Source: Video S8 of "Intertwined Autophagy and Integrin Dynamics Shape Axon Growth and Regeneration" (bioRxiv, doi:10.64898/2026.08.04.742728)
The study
The authors culture dorsal root ganglion explants from adult mice for three days on laminin, cut the axons with a needle, and film autophagic vesicles and β1-integrin vesicles in the distal axon (about 100 µm from the tip), to ask how they relate to axon growth and regeneration.

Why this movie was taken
It belongs to the imaging session about 2 h after the cut; the same kind of recording was also made straight after cutting. The mice carry a tandem RFP-EGFP-LC3B reporter, which marks autophagosomes (both colours) and autolysosomes (red only). One channel is shown in inverted grey, so dark means bright signal; it is probably RFP, as in the matching figure, in which case the two vesicle types cannot be told apart. Printed labels mark axons sorted by length change over the 2 h: regenerating (at least 5 µm longer), retracting (at least 5 µm shorter), static (less than 5 µm change). Spinning disk confocal, 1 frame per second for 2 min; the printed clock counts seconds of this recording. Scale bar 25 µm.

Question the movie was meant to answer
How are LC3-positive vesicles distributed, and how do they move, in the distal parts of the three classes of cut axon?

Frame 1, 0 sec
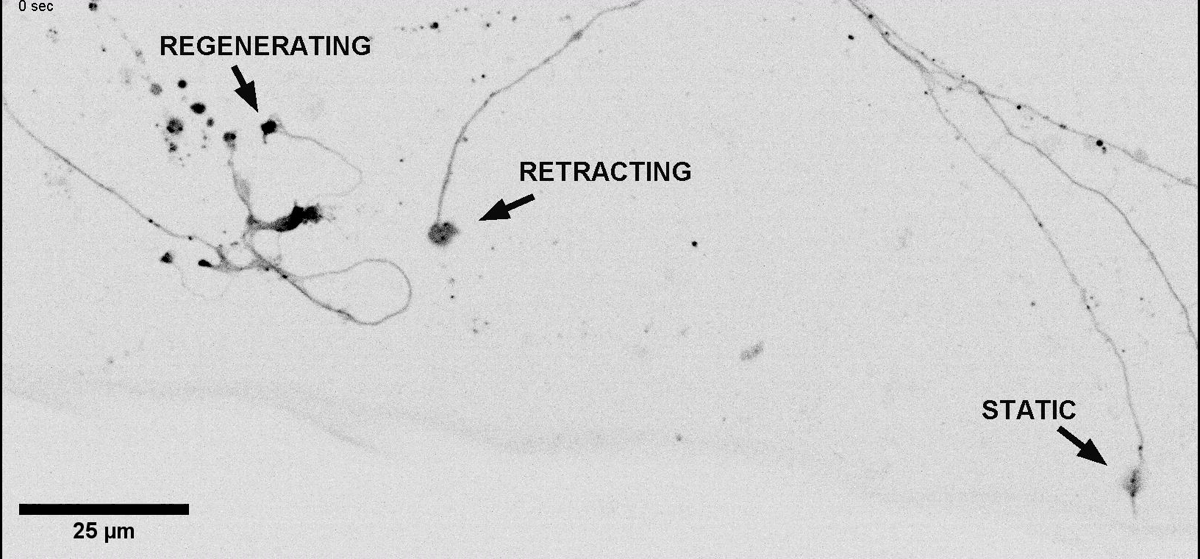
These are sensory axons from adult mouse dorsal root ganglia, cut about 2 h earlier and now committed to different outcomes. A severed axon must reseal its membrane and rebuild its tip, either as a growth cone that pulls on laminin through integrins or as a swollen, stalled bulb. In other neurons, autophagosomes form largely in the distal axon, enclose worn components, and ride dynein toward the soma while fusing with lysosomes. LC3B marks these vesicles but is also soluble, so the faint shafts probably show cytosolic reporter and the puncta vesicles, autophagosomes and autolysosomes alike if this is RFP.

The regenerating axon has a branched, looping end arbor, and LC3 signal is concentrated in several of its tips, including the marked one and a broad, ragged-edged ending. The retracting axon ends in a rounded bulb about 4 µm wide with mottled signal, suggesting vesicles held in a retraction bulb. The static axon has a small, slender ending with a few puncta. Thick endings also hold more cytosol, so intensity alone does not count vesicles. Rounded bodies lying off the shafts near the regenerating arbor are probably remnants of severed axons. One frame cannot show transport; the recording will test whether puncta travel or stay trapped at each tip.

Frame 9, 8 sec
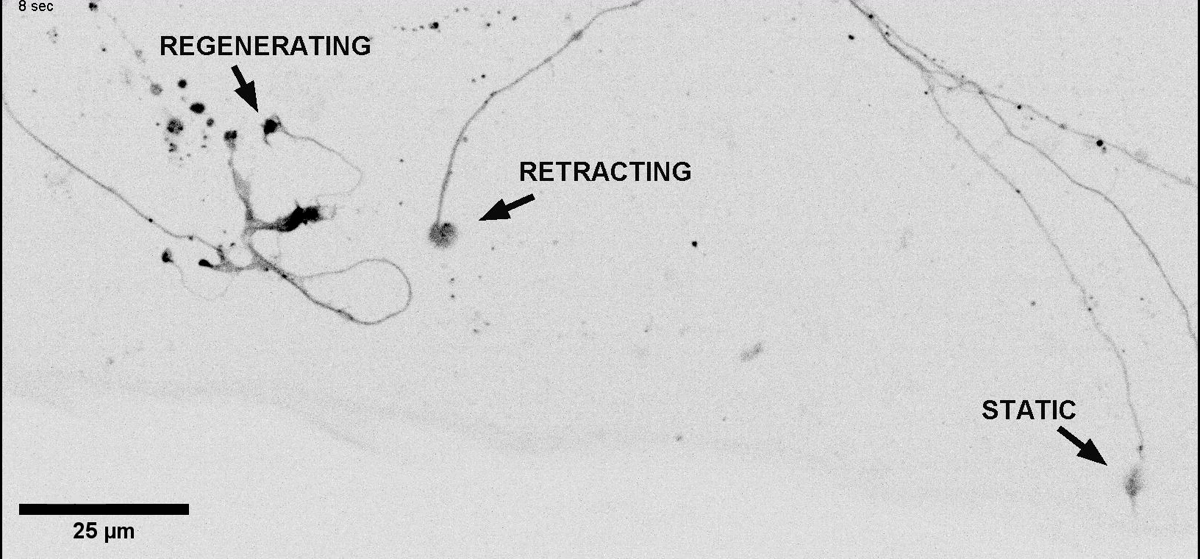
LC3 vesicles are already being carried along these axons, in both directions. On the static axon, a dense punctum roughly 45 µm behind the ending runs steadily away from it, about 6 µm in 8 s (0.7 µm/s), as expected for dynein-driven transport toward the soma. On the shaft entering the regenerating arbor, a small vesicle appears beside a dark, stationary punctum at about 2 s and moves some 5 µm toward the arbor by 7 s, near 1 µm/s. This outward run is probably kinesin-driven. Most other clear shaft puncta shift by 1 µm or less, so they were probably paused or tethered.

The retraction bulb stays put but changes from an angular outline to a rounder one, and the dark spots inside it rearrange and become less distinct. LC3 vesicles probably jostle in a swollen ending where disorganised microtubules offer no consistent track out. The marked regenerating tip shows a faint rim beside its dense core, perhaps a vesicle-poor growth-cone margin, without measurable advance. In the static ending, the puncta blur into a diffuse signal; vesicles moving in depth could do this as easily as true dispersal.

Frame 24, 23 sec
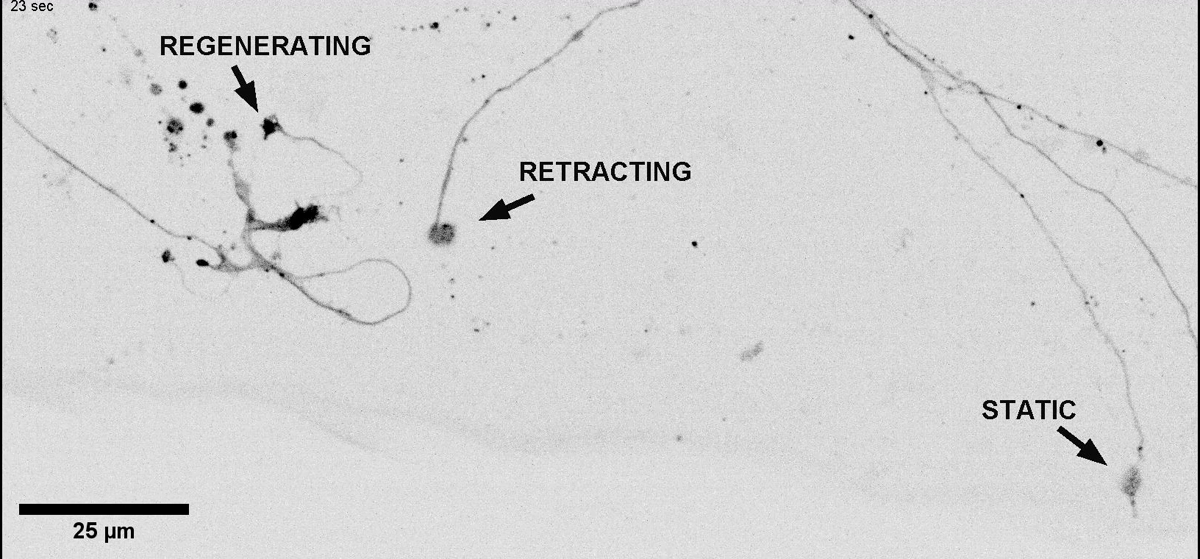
A single LC3 vesicle can now be followed on a long outward run through the regenerating arbor. It travels about 17 µm between 9 and 23 s (1.2 µm/s), from the entering shaft across the thin sheet at the branch point, past the dark puncta beside the fine side process, and at about 21 s into one strand of the loop. It passes these stationary puncta without a visible stop, so long processive transport and paused or tethered vesicles share one axon. A dark body lying in the gap beside the branch point behaves differently: it flickers and jumps about 1 µm back and forth with no net travel, more like a vesicle in a flexing protrusion, or a loose fragment, than motor transport.

On the static axon, the punctum ends its proximal run at about 10 s and then drifts back roughly 2 µm, so its transport is not one-way.

The marked tip keeps its dense core while a short side process lengthens slightly and is drawn back. The fringe of the broad ending also changes, probably through actin turnover. The retraction bulb stays in place and its spots become distinct again, so their fading was not vesicle loss. The static ending broadens slightly, with a punctum at the base of its distal filament.

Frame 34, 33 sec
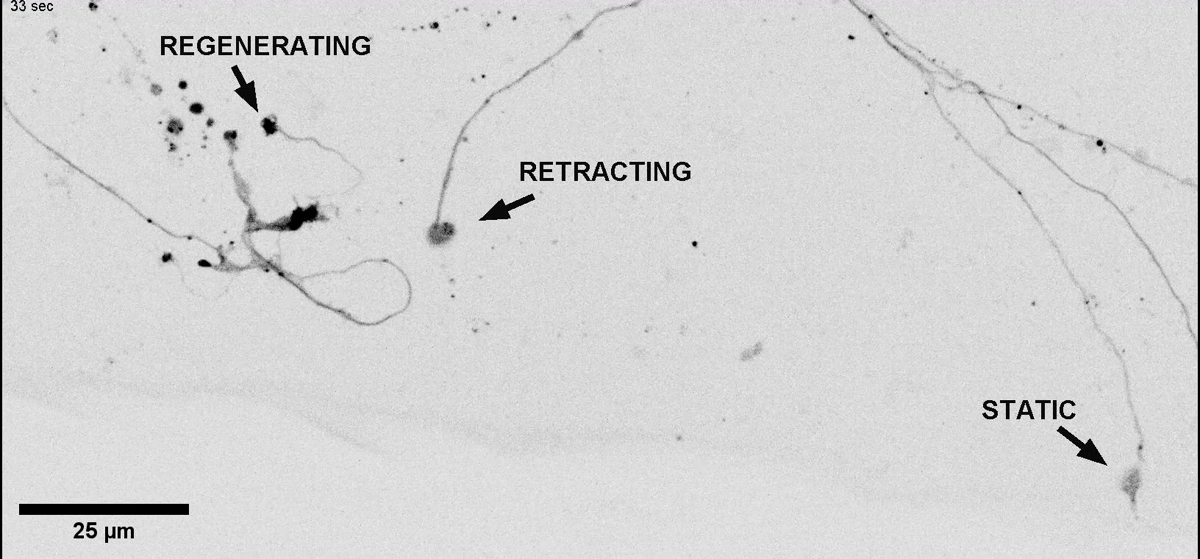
The regenerating arbor's outward-moving LC3 vesicle keeps going along the loop, another 10 µm in 10 s, at the same 1 µm/s. So steady a run fits processive motor transport along continuous microtubules, and it carries the vesicle away from the shaft that enters the arbor.

The retracting axon shows the opposite direction. About 20 µm behind its bulb, one of two neighbouring puncta pulls away and moves about 4 µm toward the soma by 33 s, mostly in the last 7 s at 0.5 µm/s, as expected for dynein. Its neighbour stays behind. Retrograde transport therefore still works in the shaft of a retracting axon, even though nothing is seen leaving the bulb itself.

Within the bulb, the mottled pattern at 23 s gives way to one or two darker spots toward one side, and the outline becomes lopsided while the neck stays put. This fits local crowding of vesicles in a soft ending, though movement in depth could also sharpen a spot.

The marked regenerating tip puts out a small looped margin and pulls it in around its dense core, without net advance. The static ending barely changes.

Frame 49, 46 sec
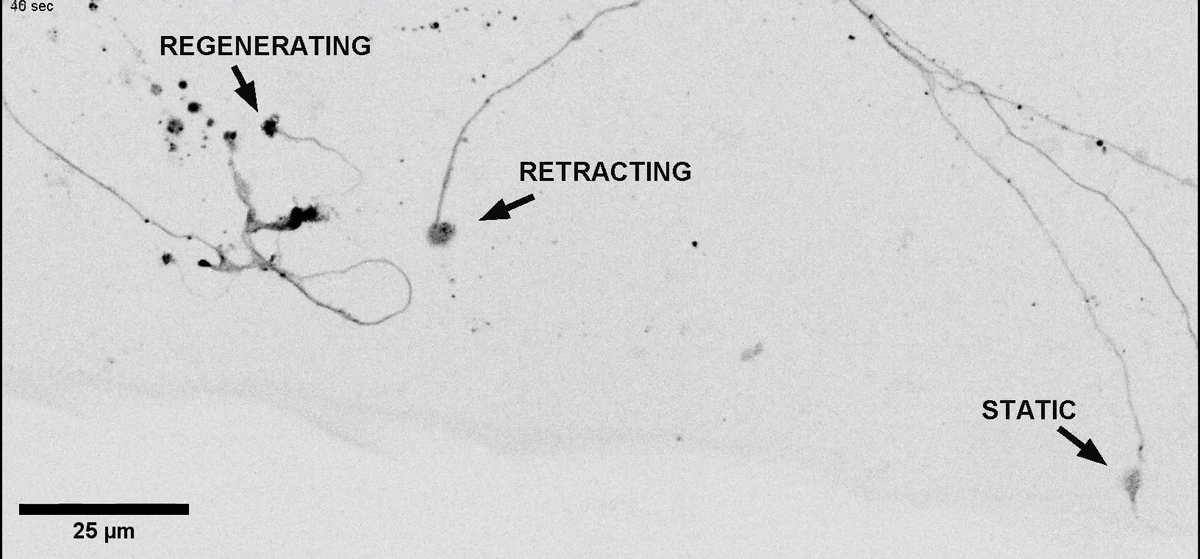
The outward LC3 vesicle rounds the far side of the regenerating arbor's loop, covering about 16 µm more in 15 s. From here on the recording's compression freezes faint detail for seconds at a time, so the vesicle shows only intermittently and apparent stillness is weak evidence. In the retracting axon, the vesicle moving toward the soma covers almost 4 µm more by 38 s and is then lost, still heading away from the bulb.

At the foot of the fine side process, the pale LC3 signal darkens from about 41 s, resolves into two puncta up to about 1 µm apart, and ends as an elongated cluster against the shaft. No vesicle is seen arriving, so these bodies may be held in a short protrusion and moving in and out of focus; two touching puncta do not show fusion.

The retraction bulb becomes rounder again, so its lopsidedness was transient, while its darkest spots stay toward the same side: these vesicles remain confined. The marked regenerating tip flickers at its margin around a dense core without net advance, and the static ending barely changes.

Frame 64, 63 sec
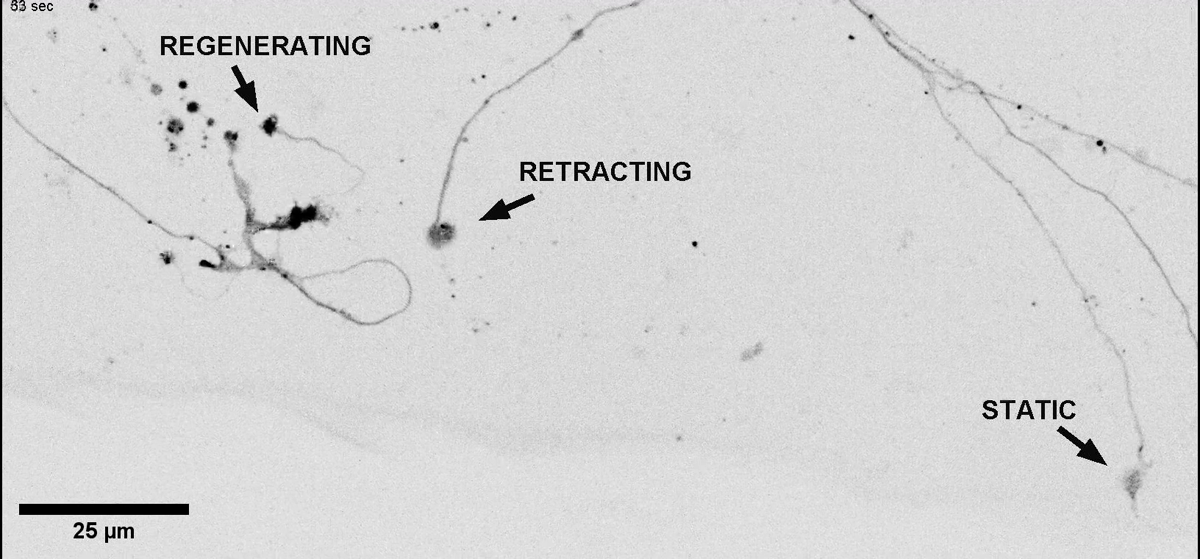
The outward LC3 vesicle reaches the thicker, beaded strand on the far side of the regenerating loop at about 53 s and is then lost among its stationary puncta. It has been followed over about 55 µm in 51 s, an average of 1.1 µm/s with no clear reversal. Such a run shows that vesicles are carried into the newly built part of this axon as well as out of it, at least occasionally. It could be an autophagosome or autolysosome carried by kinesin; the single channel cannot say which.

The cluster at the foot of the side process stays dark until about 57 s, then thins, leaving only faint signal by 63 s. No punctum is seen departing along the shaft, so loss of focus explains this as well as transport does. The darker punctum just beyond the junction stays.

The retraction bulb bulges again to one side, while its darkest spots stay on the opposite side and none visibly leaves. The marked regenerating tip briefly extends a small rim around its dense core without net advance. The static ending keeps its position and diffuse signal; a faint spur beside its neck may be a new filopodium-like process.

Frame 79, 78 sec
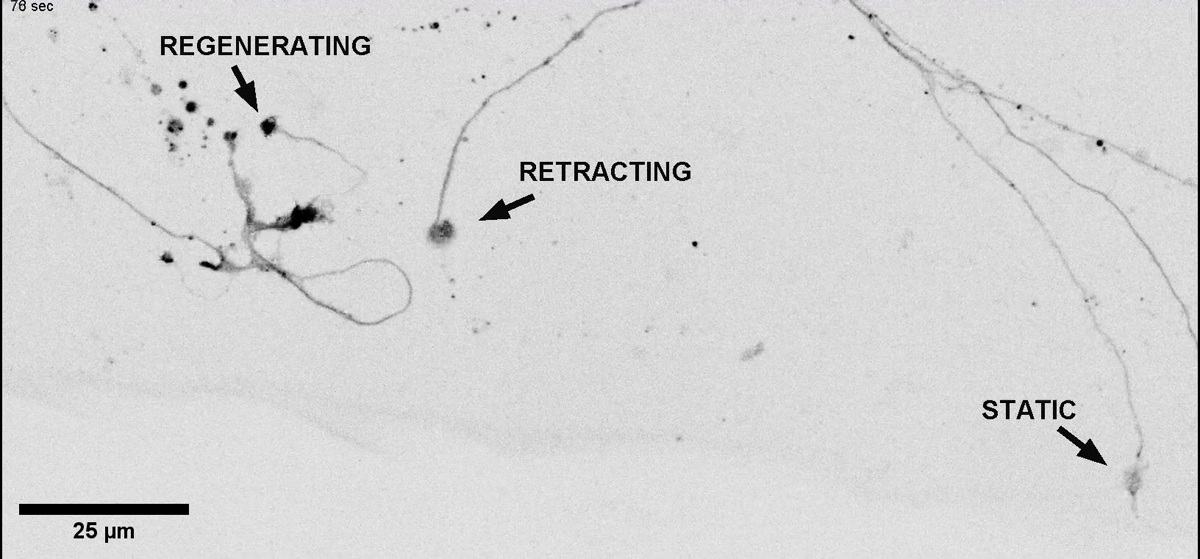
The static axon shows a small distal movement of LC3: the dark punctum at its neck, steady for the first minute, elongates and shifts about 1 µm toward the ending by 72 s. The spur beside the neck is still present at 78 s, a short hooked process, so this ending goes on building membrane although it is not lengthening.

At the foot of the regenerating arbor's side process, small puncta are distinct again at about 69-75 s and largely faded by 78 s, while the darker punctum just beyond stays. They reappear in the same small area, without a track leading in or out, which suits bodies confined there and moving through focus at least as well as repeated delivery. The body beside the branch point also disappears within about 3 s.

The broad regenerating ending changes its pale fringe, with a thin, rounded veil at its outer edge by 70 s, while its dense LC3-rich core stays put. This is probably actin-driven membrane probing ahead of vesicle-rich cytoplasm. The marked tip likewise changes its rim without net advance.

The retraction bulb becomes rounder and its internal spots rearrange, with no visible export.

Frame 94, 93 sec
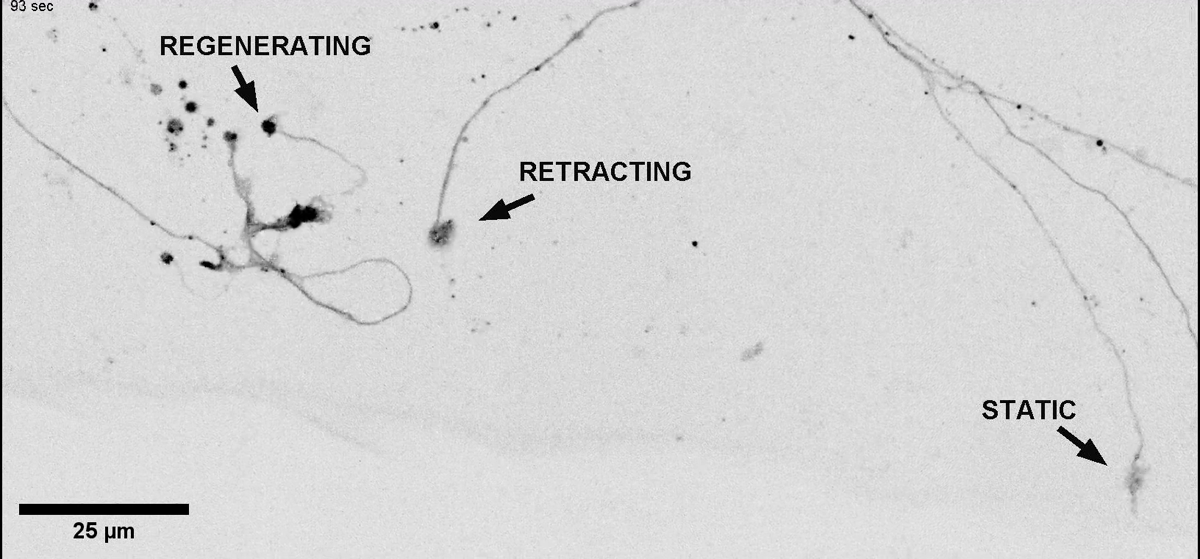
LC3-rich material advances along the retracting axon's shaft. About 27-30 µm behind the bulb, an elongated dense patch enters view at about 74 s and moves some 2 µm toward the bulb by 85-90 s. Supply toward the tip therefore continues behind a retraction bulb, while nothing is seen leaving it. The bulb itself goes from round to lopsided by 83 s and is obliquely elongated at 93 s as its spots rearrange, consistent with continued local confinement.

The static ending fills out around its spur between 83 and 93 s, as pale cytoplasm spreads from the body of the ending into it. The ending widens on that side but holds its position, and the punctum at its neck becomes less compact.

Puncta at the foot of the regenerating arbor's side process are distinct at 87-90 s, form an oblique cluster against the shaft and thin out by 93 s, with the dark punctum just beyond still in place. Again no path in or out is visible. The broad ending opens rounded, pale loops in its fringe at 83-88 s, and the marked tip keeps a faint veil beside its core without net advance, so membrane probing continues ahead of LC3-rich cytoplasm.

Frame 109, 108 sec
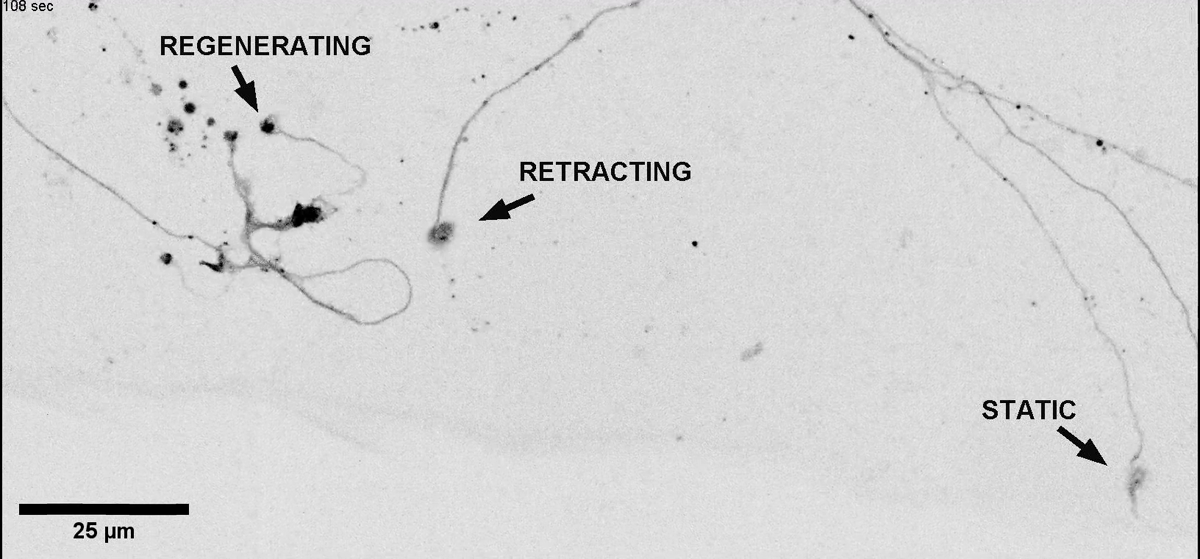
A vesicle-sized LC3 punctum separates from the dense patch on the retracting axon's shaft and moves about 3 µm toward the bulb by 97 s, hesitates about 24 µm short of it until about 103 s, then turns back, roughly 2 µm by 108 s. Such a reversal suggests opposing motors on one vesicle, and shows that transport in a retracting axon is bidirectional.

In the static ending, a distinct dark punctum forms within the diffuse signal from about 94 s and persists at 108 s, while the neck punctum grows fainter. Delivery from the neck is possible, but no vesicle is seen crossing.

The regenerating arbor keeps remodelling its endings. The broad ending's looped fringe is drawn out into a more pointed, pale veil by about 100 s. The marked tip reshapes its veil without net advance, while the area of its dense core falls by about a quarter between 86 and 108 s, perhaps as contents spread or leave focus. A short LC3-rich process near the branch point changes from a bar to a forked hook, so vesicle-dense parts of the arbor are deformable too.

The retraction bulb shortens into a compact oval, its darkest signal toward one side, and no vesicle visibly leaves by the neck.

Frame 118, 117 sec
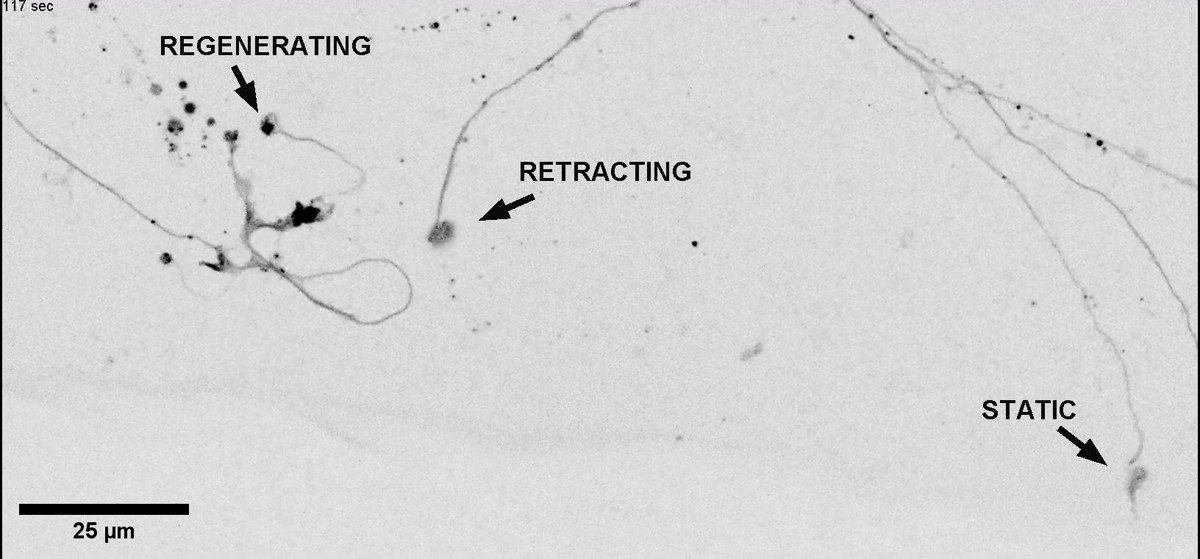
The LC3 punctum on the retracting axon's shaft continues its return toward the soma, reaches the dense patch at about 114 s and emerges on its far side by 117 s, about 4 µm in 9 s. Its outward trip and return together keep it in the shaft, so neither brings anything into or out of the bulb. The bulb's signal becomes more evenly mottled, with one dark spot left near its edge and no visible export up the neck. Over nearly two minutes, this fits vesicle confinement in the ending beside working transport behind it.

At the foot of the regenerating arbor's side process, a dark punctum is distinct again by 117 s, nearly 2 µm from the main shaft, the same small area that such bodies have occupied throughout. This favours confinement in a short process over traffic along it.

The marked tip and broad ending reshape their pale margins around LC3-rich cores, again without net advance. The static ending becomes more hooked as the lobe beside its neck fills, and its neck grows fainter, but it neither advances nor withdraws. Stability in length does not mean an inert tip.

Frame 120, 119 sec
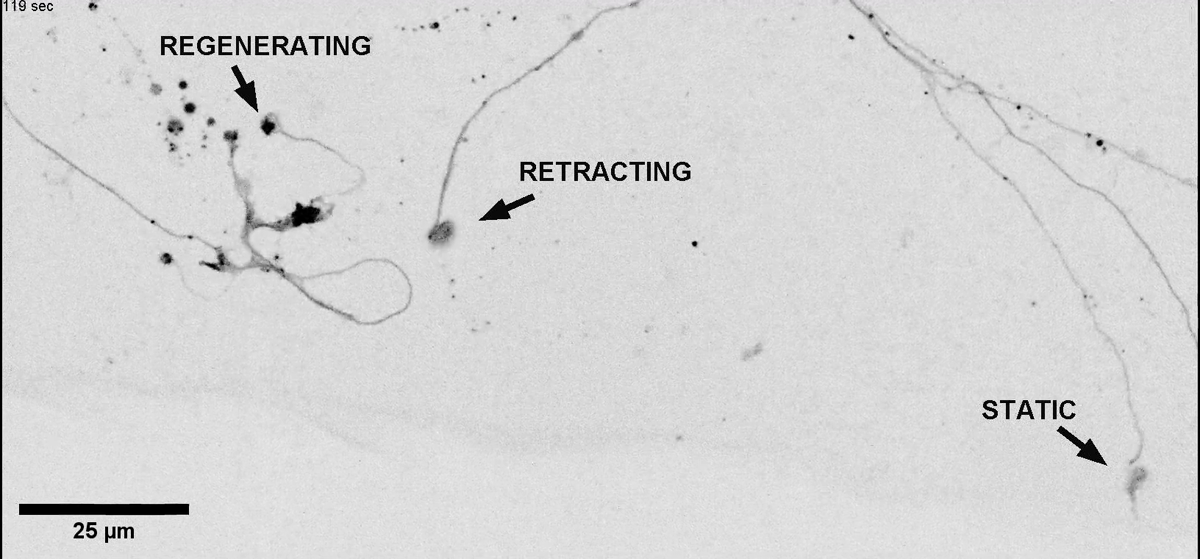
The axons do not change class-defining behaviour in these last 2 s: no tip measurably advances or withdraws. Clear LC3 puncta on the static axon hold their places, but a vesicle at 0.5 µm/s would cover only about 1 µm, so this alone cannot separate a pause from lasting tethering. The punctum beside the regenerating arbor's side process fades and returns in nearly the same place within these 2 s, as expected for a confined body moving through focus.

The retraction bulb's mottling shifts again without visible export, consistent with LC3 vesicles confined in a swollen ending. The regenerating tips keep dense LC3-rich cores, and the static ending keeps its hooked shape.

Across the recording, LC3 signal is heaviest in the regenerating endings, but directed vesicle movement was seen in all three classes: a long outward run in the regenerating arbor, movement both ways in the retracting shaft, and a short run toward the soma in the static shaft. With one labelled example per class, and signal that also reflects cytosolic volume, this cannot show whether vesicle supply or movement drives regrowth.

